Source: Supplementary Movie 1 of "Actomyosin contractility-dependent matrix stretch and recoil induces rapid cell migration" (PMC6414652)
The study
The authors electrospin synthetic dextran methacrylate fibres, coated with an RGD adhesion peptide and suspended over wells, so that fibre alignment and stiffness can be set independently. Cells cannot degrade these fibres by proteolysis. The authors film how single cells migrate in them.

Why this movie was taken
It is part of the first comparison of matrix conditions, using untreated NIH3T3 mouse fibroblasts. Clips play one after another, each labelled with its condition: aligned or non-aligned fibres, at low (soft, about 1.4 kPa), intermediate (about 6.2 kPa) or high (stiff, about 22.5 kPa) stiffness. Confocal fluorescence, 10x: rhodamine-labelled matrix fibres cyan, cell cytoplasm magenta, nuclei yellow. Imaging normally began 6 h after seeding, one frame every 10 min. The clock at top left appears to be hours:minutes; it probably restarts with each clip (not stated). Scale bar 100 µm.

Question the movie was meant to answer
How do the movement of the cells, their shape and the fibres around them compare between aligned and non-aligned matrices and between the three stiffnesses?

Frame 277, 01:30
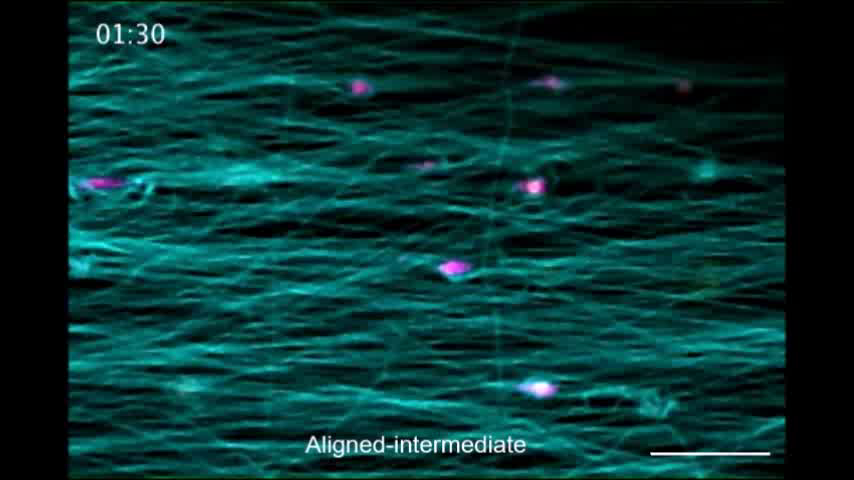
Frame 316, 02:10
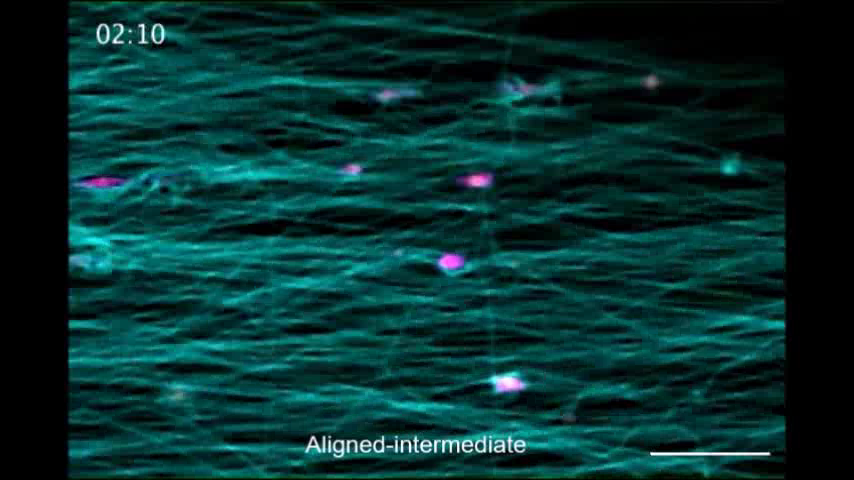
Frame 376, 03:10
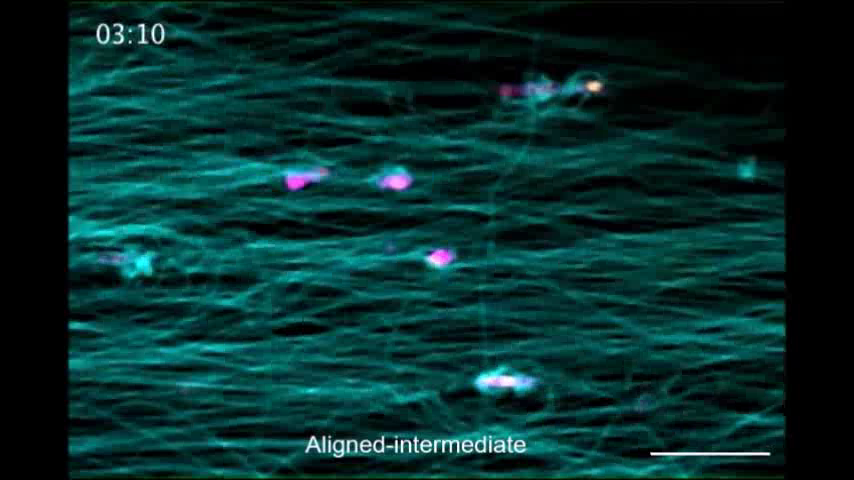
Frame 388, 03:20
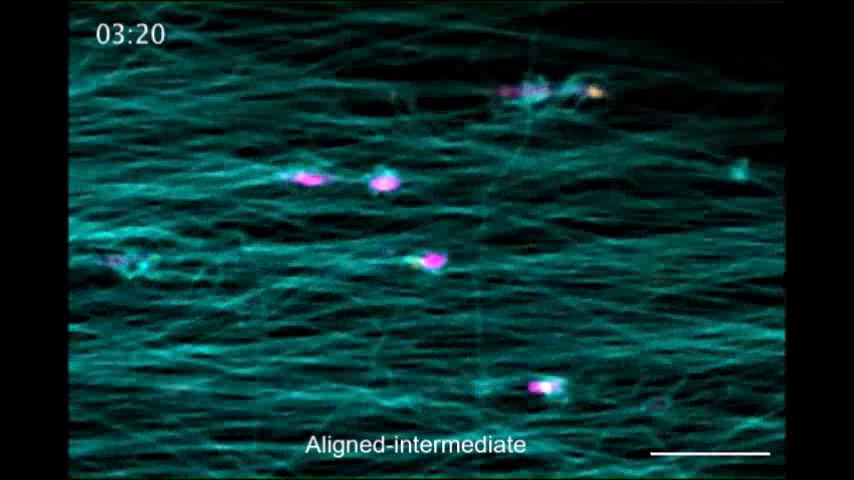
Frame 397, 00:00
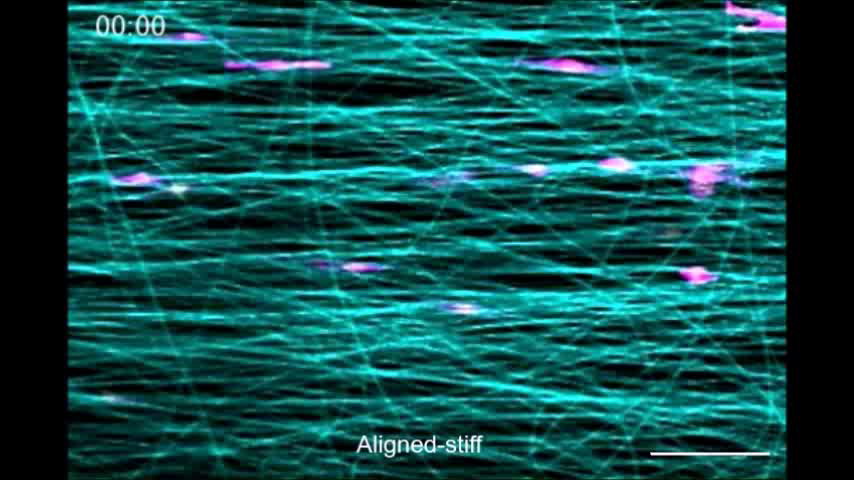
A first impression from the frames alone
Recoil can throw a cell about 100 µm backward, against its previous direction. Seen: a cell that had worked leftward with curled fibres behind it barely moves until 02:30. One step later it lies about 100 µm the other way, past the site where those fibres had curled, and the fibres there are now straight. Inference: the leading anchorage failed first, so direction was set by which adhesion yielded and not by cell polarity. Recoil would then randomise direction along the axis as well as raise speed, which matters for persistence.

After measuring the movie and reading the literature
Recoil can throw a stalled fibroblast backward
In soft aligned fibres, 2 of 6 sudden cell jumps in this clip went against the way the cell had travelled earlier, the largest about 100 µm as the stretched fibres sprang back; the paper itself already counts such backward throws.

The tests the claim most needs, adhesion and polarity markers in these cells, cannot be run here, and one expected sign failed: the matrix left of the main cell did not visibly spring left, though the image border cuts it. The cause is therefore inferred.

The event is real. In the aligned, intermediate-stiffness clip the left cell of the middle row travels left for an hour, then stalls near the border with curled fibres on its right. Between 02:30 and 02:40 it moves 101 µm right after drift correction, and the curls vanish. No other cell goes missing or appears. Fibres on its rows shift right by 26, 17 and 11 µm with distance while controls do not. This is the paper's slingshot recoil, seen within one second in Movie 3. The matched fibres moved only a quarter as far as the cell, which ten-minute sampling leaves unexplained.

The first reading needs narrowing. Drift-corrected, the cell had stalled from about 01:20 and crept 13 µm to the right in the last 40 minutes; afterwards it kept going right. The throw opposes its older travel but not its latest motion, so failure of a leading anchorage against polarity is not shown.

How common is it? In this clip six jumps of at least 35 µm have usable history. Two of six oppose the cell's earlier travel, and one of six opposes the last 20 minutes. The second case, the bottom cell, is cleaner in direction: after long leftward travel and a stall it creeps 10 µm left, then is thrown 38 µm right while fibres spring apart on both sides and a clump stays behind on its former front side. Four of six jumps went forward, so recoil does not look random in direction here. Of five other movies, only Movie 4 offers a possible case and it depends on the landmark used; Movie 2's dissolved after drift correction.

The point is published. The text says leading-edge cells recoil mostly forward and bidirectional cells either way. Supplementary Fig. 3b plots it for 30 cells per group, by eye about 7% and 42% backward, and a reviewer had asked for it. Fig. 2 shows tracks without this count. What remains open is which end fails in a backward throw. I score it low: a sound observation already counted by the authors.

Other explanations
1. Main cell had already turned, so this is a forward slingshot in the new direction (about 45%; compatible with recoil, differs on polarity). For: 13 µm rightward creep, right tip 121 to 149 px, onward rightward travel. Against: small creep, no polarity marker. Does not fit the bottom cell, which crept left 10 µm first.
2. Crawled back within 10 min: about 5%. Against: simultaneous matrix shift and straightening.
3. Two cells confused: about 5%. For: brightness rises. Against: same object list, same nucleus colour, coincident recoil.
4. Drift or splice: under 2%. Field median -2 px at that step; continuous clock.

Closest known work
PMC6414652 (opened; the source, nearest): same cells, matrix and event, backward recoil already counted by protrusion shape. Left as new: only two worked examples with drift-corrected history; in the passages read it does not say which end ruptures in backward events.
PMC11062138 (opened; review): long-lasting rear protrusions raise the chance of reversal, stick-slip models; flat lanes, no matrix recoil.
PMC7153896 (abstract only): cells on short lanes depolarise and reverse.
PMC6863396 (abstract only): membrane tension and rear retraction.
Chen's retraction-induced movement is cited in the source; not opened.

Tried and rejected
Leftward recoil left of the main cell: not found; shift rightward, at the border, undecided. Progressive loading of right-hand matrix before the jump: within uneven field drift, not claimed. Movie 2 as a backward throw: explained by field drift. Movie 4: depends on which landmark is used. Main-cell jump of 36 µm at 03:00-03:10: merged mask, excluded. Left-tip retraction before the jump: tip cut by image border, not claimed. A marker-based polarity test and local weakening of adhesions cannot be run on these files.

